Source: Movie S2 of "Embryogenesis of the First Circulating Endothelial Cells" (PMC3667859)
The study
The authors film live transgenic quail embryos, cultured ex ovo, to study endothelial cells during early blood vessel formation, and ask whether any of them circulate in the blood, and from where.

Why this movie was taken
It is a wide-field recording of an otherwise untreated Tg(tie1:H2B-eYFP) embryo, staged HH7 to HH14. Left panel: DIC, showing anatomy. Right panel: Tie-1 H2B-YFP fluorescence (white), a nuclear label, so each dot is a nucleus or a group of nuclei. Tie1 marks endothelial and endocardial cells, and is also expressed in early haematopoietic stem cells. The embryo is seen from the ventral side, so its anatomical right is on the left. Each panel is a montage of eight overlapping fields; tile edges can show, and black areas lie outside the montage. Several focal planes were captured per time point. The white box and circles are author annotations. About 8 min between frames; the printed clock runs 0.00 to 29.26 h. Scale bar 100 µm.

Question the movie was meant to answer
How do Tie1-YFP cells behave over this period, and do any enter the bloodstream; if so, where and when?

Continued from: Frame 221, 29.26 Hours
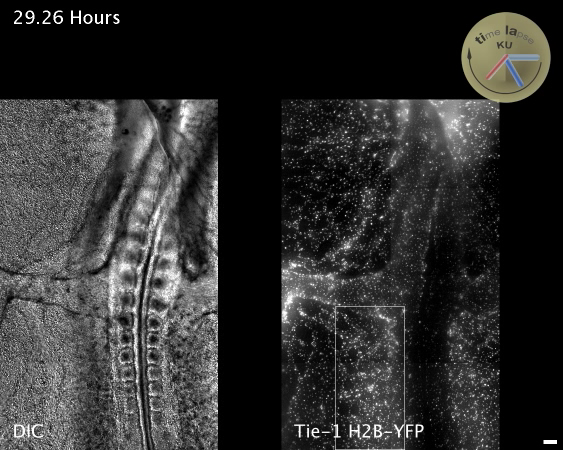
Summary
This embryo builds its first trunk vessels from Tie1-positive cells, presumably mostly endothelial, in a head-to-tail sequence behind the elongating axis. At 0–1 h these nuclei are scattered laterally, with a wide gap around the midline. By about 5 h they outline small cell-poor islands, as expected of a primary plexus. By about 8 h they form bands beside the somites, probably the paired aortic primordia, while the gap behind narrows tailward. Inward migration, known in this quail line (PMC2939056), and new Tie1 expression could both contribute. From 8 to 14 h the tail bud moves past the lateral tissue and somites keep forming. From 14 to 22 h the lateral tissues fold, the anterior axis bends, and a transverse boundary separates dense from sparse Tie1 signal. From about 24 to 29 h, nuclei on the embryo's right line up into tracks that reach toward the axis, very probably the right vitelline artery joining the aorta. From about 22.75 h, and more often after 25 h, bright Tie1-positive clusters move while the cells around them stay put.

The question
The movie answers it partly. Most Tie1 cells stay organised in tissue, changing from a scatter (0.00 h) to a plexus with medial bands (5.45–8.38 h), then to larger aligned tracks (23.94–29.26 h). Late on, some become mobile. A cluster lateral to the right body fold moves about 80 µm toward the fold (22.75–23.15 h). In the boxed plexus others move away from the axis, one by about 90 µm in 16 min (26.33–26.60 h) and one by about 165 µm in 24 min, splitting as it goes (28.33–28.73 h). Similar clusters come and go on the embryo's left. This supports Tie1 cells being carried or rolling inside vessels, more slowly than free blood. It does not show lumens, the moment of release, or whether the cells are endothelial or haematopoietic. At the circled aortic region (12.4–24.2 h) clusters creep and later fade, and the circle itself moves, so an aortic source stays open.

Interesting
1. The Tie1-poor midline wedge closes tailward behind segmentation (0–20 h). Somite or axial signals might time medial recruitment. I am fairly sure of the order, though shading affects the gap's edges, and unsure of the cause. Tracking photoconverted lateral cells would separate migration from new expression; blocking segmentation would test coupling.

2. The moving clusters in the box all head away from the axis, and they grow frequent as the vitelline artery forms (25–29 h). They might be shed from the aorta or artery and tumble outward through the plexus. I am confident that they move, and guessing about source. Filming at one frame per second with injected dye would show whether they lie in a lumen; photoconverting aortic cells would test where they come from, and stopping the heart whether flow moves them.

3. Cell-poor islands on the embryo's right enlarge and partly merge (about 18–22 h). Plexus links could be lost by regression, fusion or cells moving away. Such islands are known to vanish and re-form in this line (PMC2939056). I am moderately sure of the change, less so of the cause. A membrane endothelial reporter with confocal tracking, plus a cell-death marker, would distinguish these.

